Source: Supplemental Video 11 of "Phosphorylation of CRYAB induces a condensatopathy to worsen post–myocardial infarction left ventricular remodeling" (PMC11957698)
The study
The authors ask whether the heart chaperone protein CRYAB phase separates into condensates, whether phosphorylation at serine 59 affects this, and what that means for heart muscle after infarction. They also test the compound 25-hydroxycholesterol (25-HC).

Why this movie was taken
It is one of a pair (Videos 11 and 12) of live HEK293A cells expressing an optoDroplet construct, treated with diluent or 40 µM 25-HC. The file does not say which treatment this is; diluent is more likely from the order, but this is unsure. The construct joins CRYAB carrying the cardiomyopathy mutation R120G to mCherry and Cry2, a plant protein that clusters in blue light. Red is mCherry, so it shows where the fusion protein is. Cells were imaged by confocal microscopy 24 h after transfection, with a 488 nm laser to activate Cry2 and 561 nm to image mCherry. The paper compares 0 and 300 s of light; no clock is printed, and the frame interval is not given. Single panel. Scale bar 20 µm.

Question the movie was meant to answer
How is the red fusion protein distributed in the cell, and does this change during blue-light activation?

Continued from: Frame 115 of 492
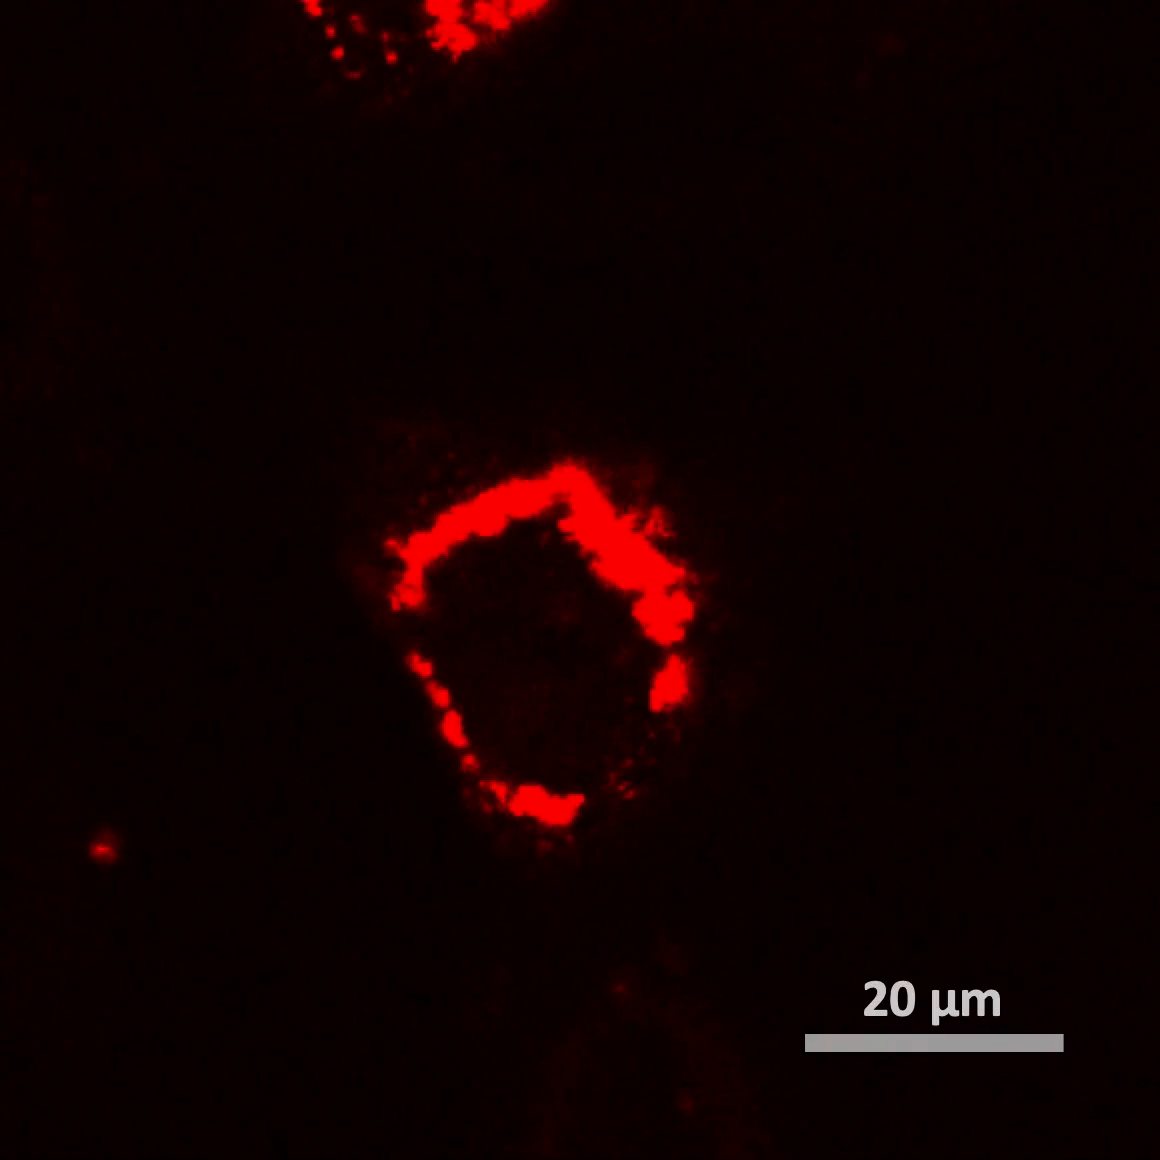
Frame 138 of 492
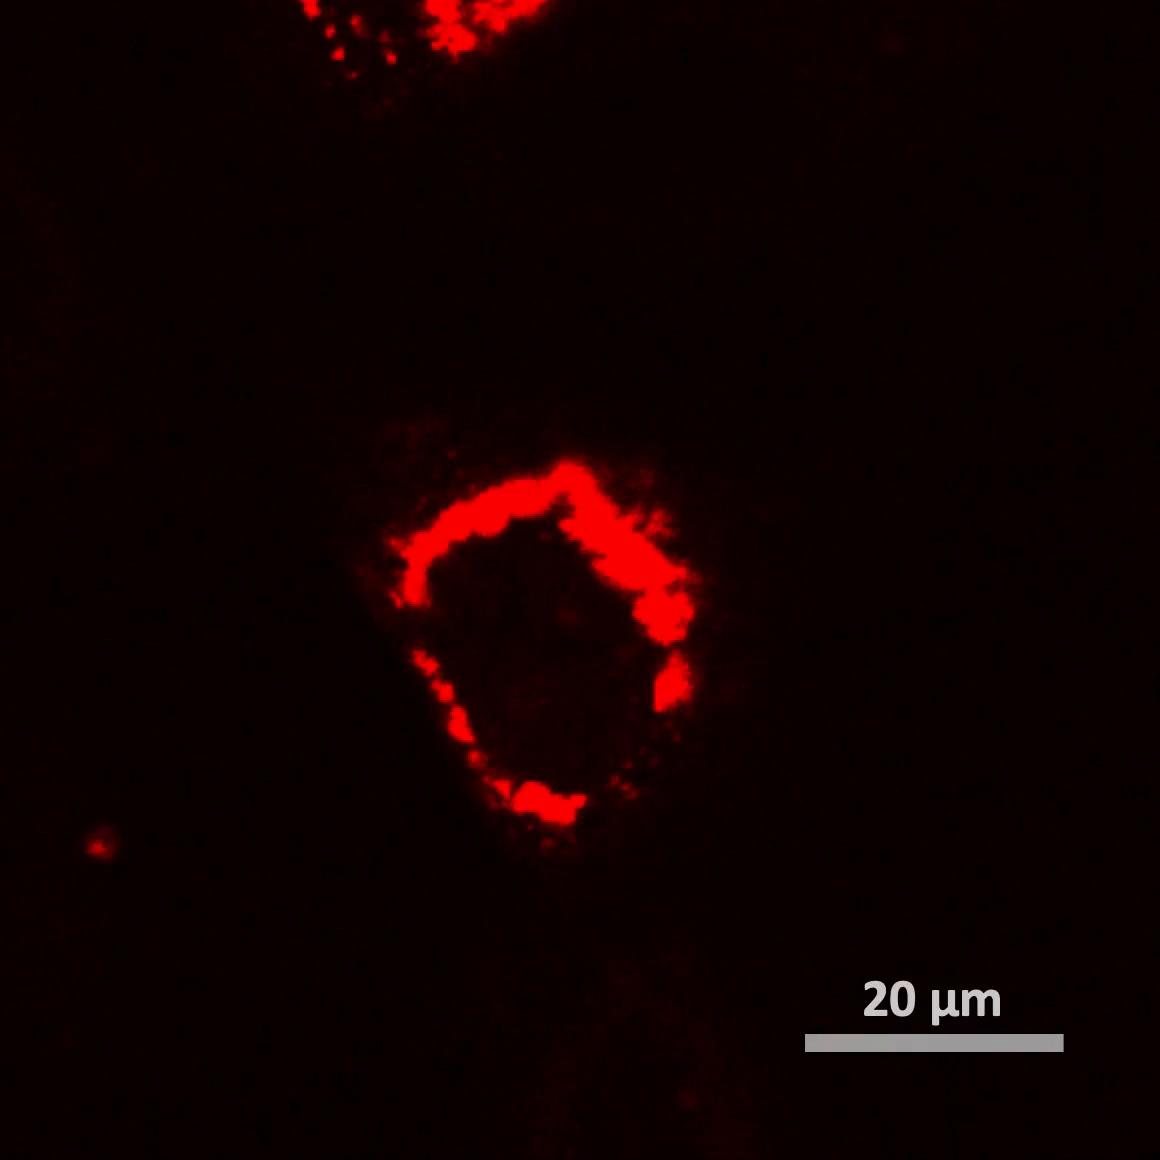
The cell edge on the thin side keeps retracting, but more slowly. The dim margin and the row of small R120G clumps move together by only about 0.5–0.6 µm, less than half their previous shift, while the thick masses opposite and the adjoining end mass hardly move. The clumps stay separate and in order, which again suggests that the edge carries them along, rather than attraction between them. The signal they gained during the fast retraction levels off, as expected if packing or a new focal position caused it, whereas continued recruitment should have kept adding to it.

At the nearer end of the thick mass, a ragged tip becomes slightly more compact. Local compaction of fusion protein could do this, but so could the same retraction or a small tilt, and one smoothed tip does not show liquid-like rounding.

No new mCherry condensates appear in the cytoplasm or presumed nucleus, so a Cry2 response is still not visible. The spot near the dimly outlined cell, already faint, disappears early in the interval, probably by leaving the focal plane, though the movie cannot exclude dispersal.

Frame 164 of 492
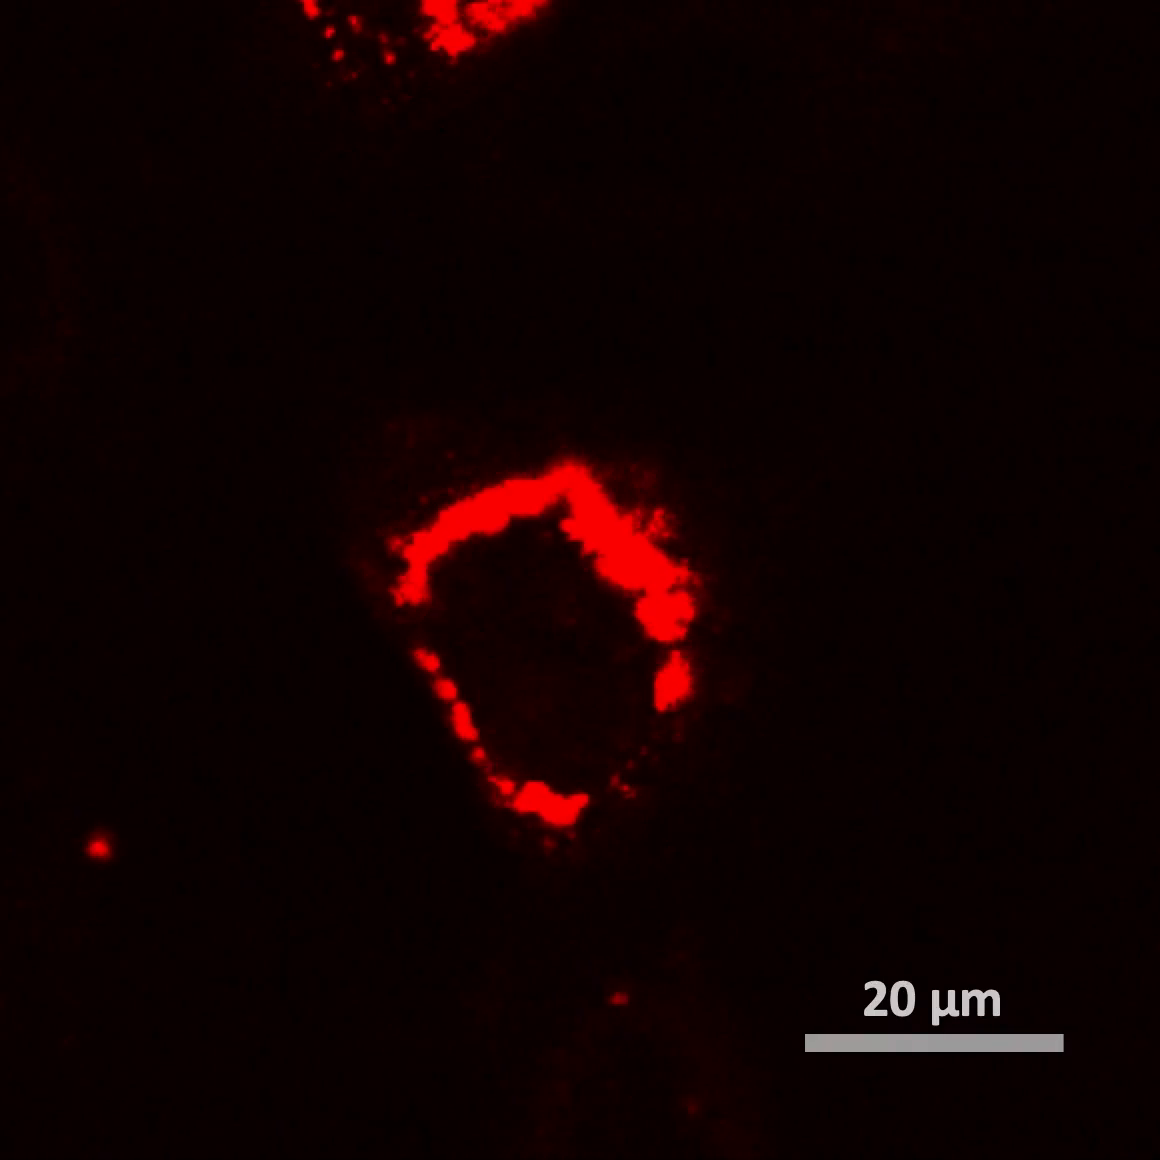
The cell's edge retraction has slowed to a creep, and the R120G assemblies slow with it. The row of small clumps on the thin side moves inward and upward by only about 0.2–0.4 µm, and the thick masses keep their outlines and gaps. The upper clumps look slightly smoother, and the dim gaps between them partly fill in while their centres stay the same distance apart. That could be mild packing of fusion protein as the edge draws in, but it is near the resolution limit and a small focus change could produce it. The clumps still do not coalesce, which fits solid-like or tethered assemblies, although the edge moves them in parallel and never pushes them hard together.

An mCherry spot reappears late in the interval beside the dimly outlined cell, while the isolated body elsewhere sharpens and brightens. If this is the spot lost earlier, its return favours focal movement over dispersal. A light-induced cluster is possible, but one spot is weak evidence. The ring cell itself gains no new condensates, so a Cry2 response remains undetected there.

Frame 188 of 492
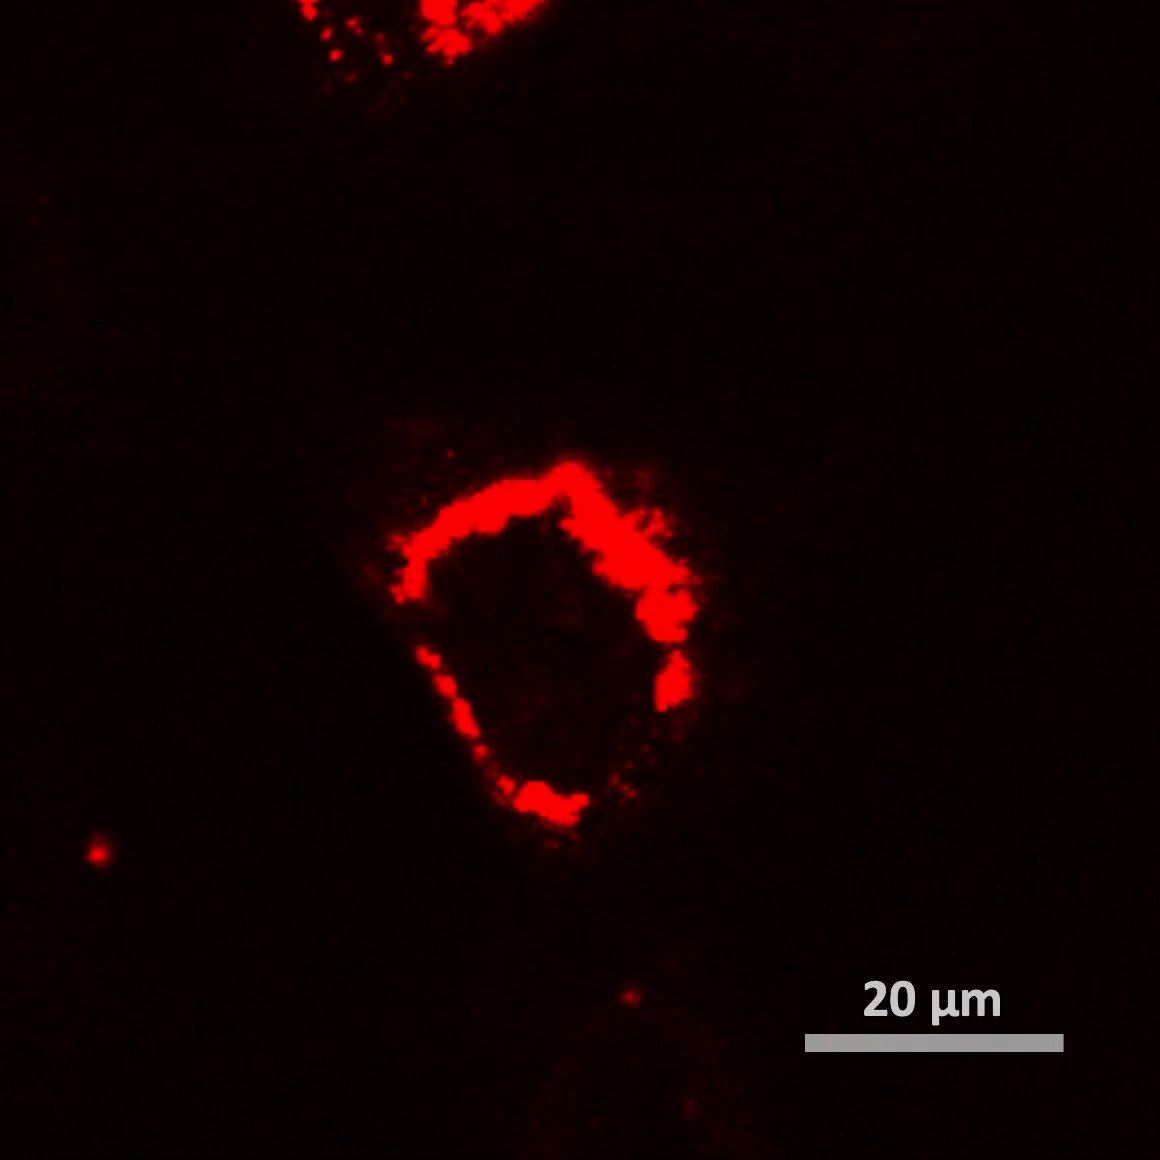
The retracting cell edge has almost stopped carrying the R120G assemblies inward. The row of small clumps shifts only about 0.2–0.3 µm, now mostly along its own length, and the thick masses keep their outlines. The gap between two clumps in the middle of the row fills with more mCherry signal, though their centres come no closer and they show no clear fusion or rounding, so the mild smoothing noted earlier has not developed into liquid-like behaviour. The assemblies probably moved with the edge and then stayed where the cell's structure left them.

One very faint mCherry speck becomes distinct just outside the thick mass midway through and persists. Light-driven clustering of residual soluble fusion could produce it, but so could an existing particle entering focus; a broad Cry2 response should yield many puncta.

The spot beside the dimly outlined cell jumps about 1 µm without growing, and the isolated body moves about 0.5 µm in a different direction. Both behave like small mobile particles rather than growing condensates.

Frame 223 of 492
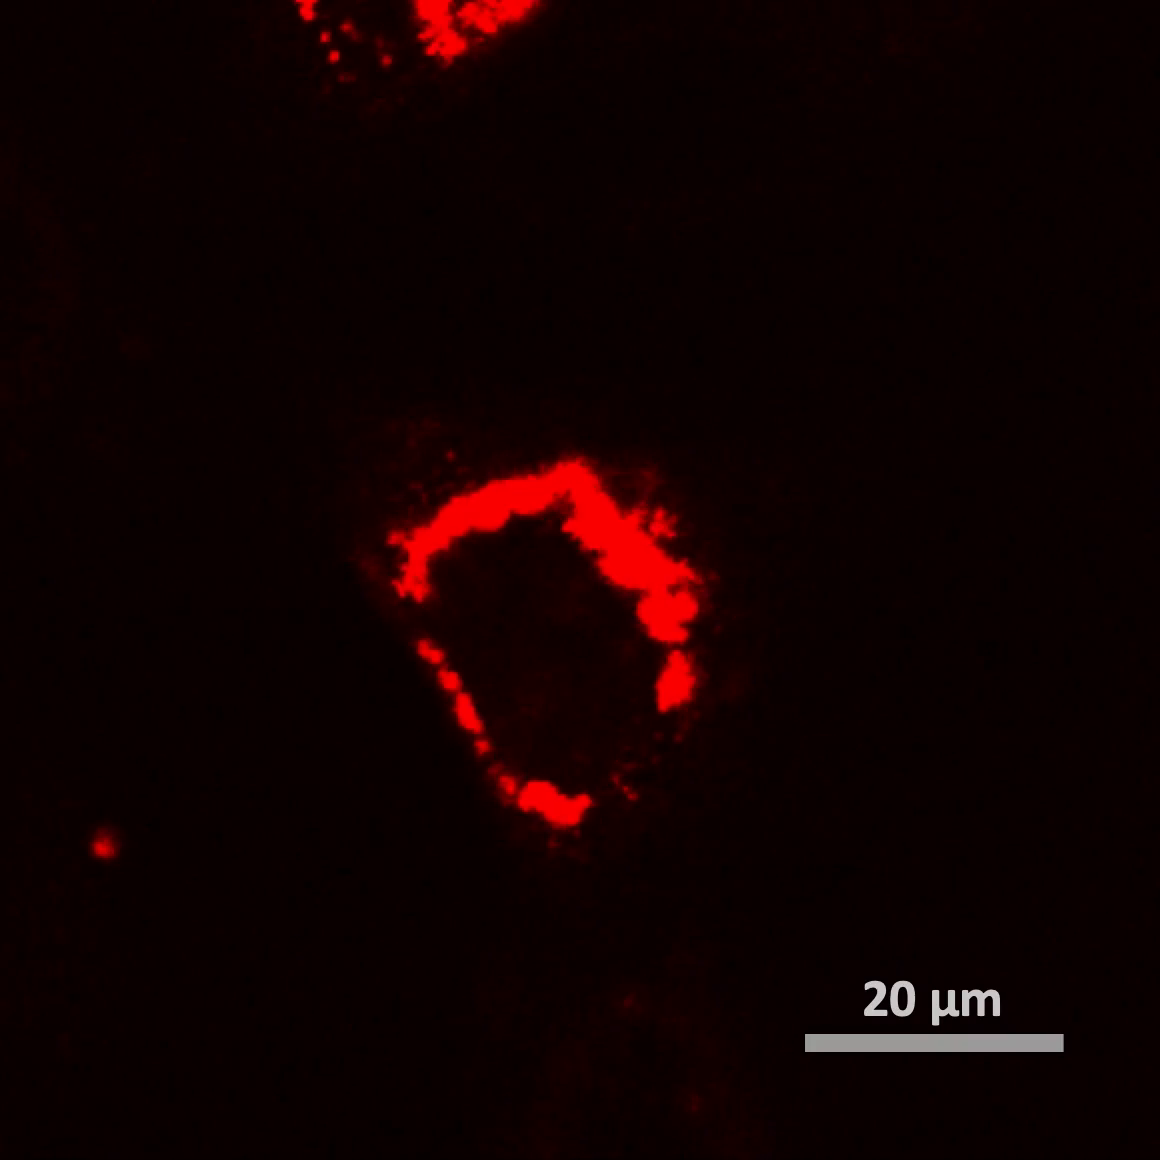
The R120G fusion remains in its established assemblies as the movie nears its midpoint, still with no new set of mCherry condensates. If the movie spans the paper's 300 s, roughly two minutes of activation have passed. Cry2 usually clusters well within that time, so a lack of available soluble fusion becomes a more likely explanation than too little light, although the timing is unconfirmed.

The small clumps slide about 0.3–0.7 µm along the retracting cell margin, away from the end mass, while the thick masses barely move, except at the tip ahead of the row, which draws back about 0.4 µm. The middle pair whose gap had brightened remains distinct, so that was not the start of fusion. The cell edge probably carries the clumps as discrete, solid-like bodies.

The faint speck outside the thick mass persists without obvious growth, and the spot beside the dimly outlined cell fades almost completely. That fading argues against a growing light-driven cluster, but cannot separate loss of focus from dispersal. The isolated body brightens and dims repeatedly, most simply by moving through focus.

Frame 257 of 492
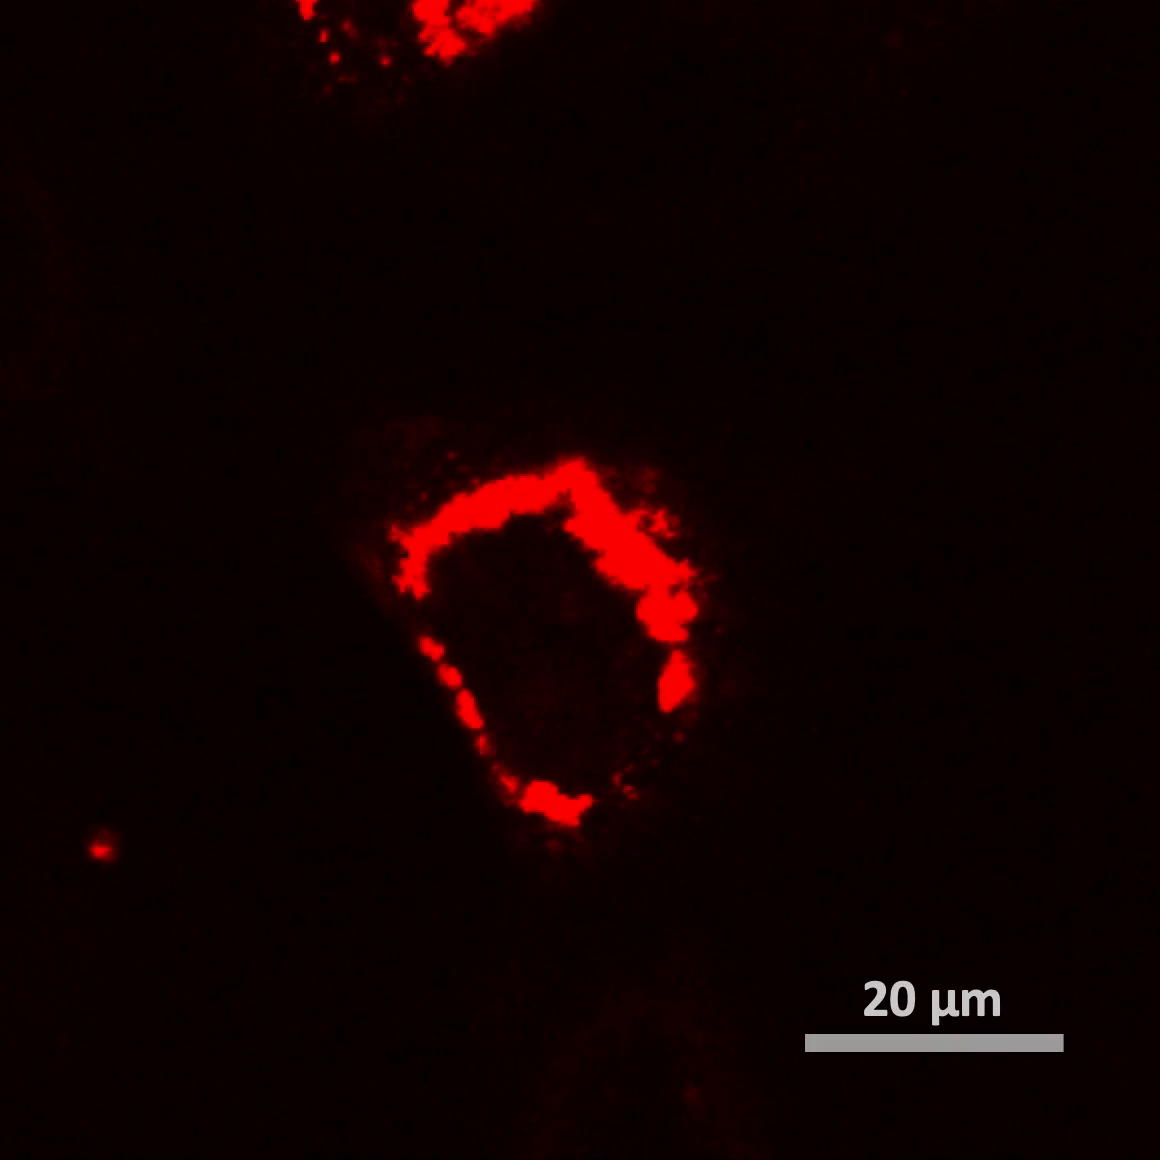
The R120G fusion stays in the same perinuclear assemblies past the movie's midpoint, and the cell still shows no broad Cry2 response. The thick masses keep their corners, notches and ragged fringe, and no new mCherry puncta collect in the cytoplasm or the presumed nucleus.

The small clumps slide about 0.2–0.3 µm along the cell margin, away from the end mass, continuing the earlier drift more slowly. The middle pair again looks like separate bodies with slightly rounder outlines. Because the brighter bridge between them has not led to fusion, the cell edge probably carries them as discrete, solid-like or tethered pieces. The rounder outlines are too close to the resolution limit to count as liquid behaviour.

The faint speck outside the thick mass weakens by about a fifth instead of growing, so a particle near the edge of focus fits it better than a light-driven cluster for now. The spot beside the dimly outlined cell is now lost, which also argues against growth there.

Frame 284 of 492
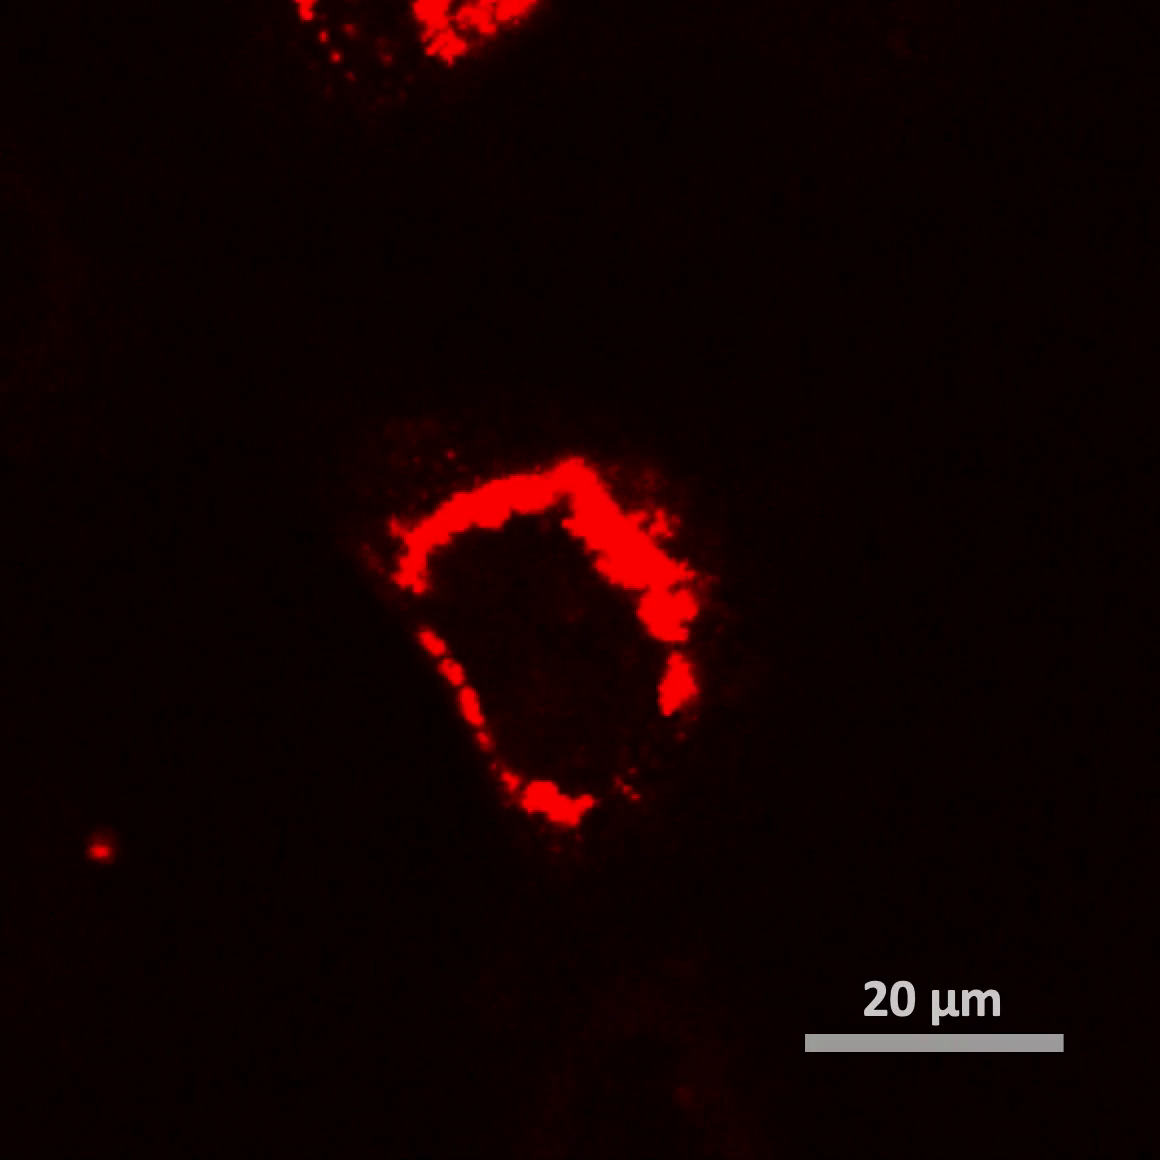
The R120G fusion still shows no general Cry2-driven redistribution: its perinuclear masses keep their corners and notches, and neither the cytoplasm nor the presumed nucleus gains a lasting population of new mCherry puncta.

The cell continues to shift its small clumps slowly, by about 0.3–0.6 µm along the row, away from the end mass. The tip of the thick mass ahead of them draws back by about 0.3 µm, so the gap stays nearly constant. Shared movement of the cell edge probably carries both; attraction or fusion should have narrowed the gap. The row also looks slightly slimmer, but a small change in focal position could do this without any loss of protein.

The faint speck outside the thick mass brightens by about half at the end of the interval, while some tiny spots in the neighbouring cell dim. Light-driven recruitment could brighten the speck, but such mixed changes fit particles crossing the focal plane better than coordinated assembly.

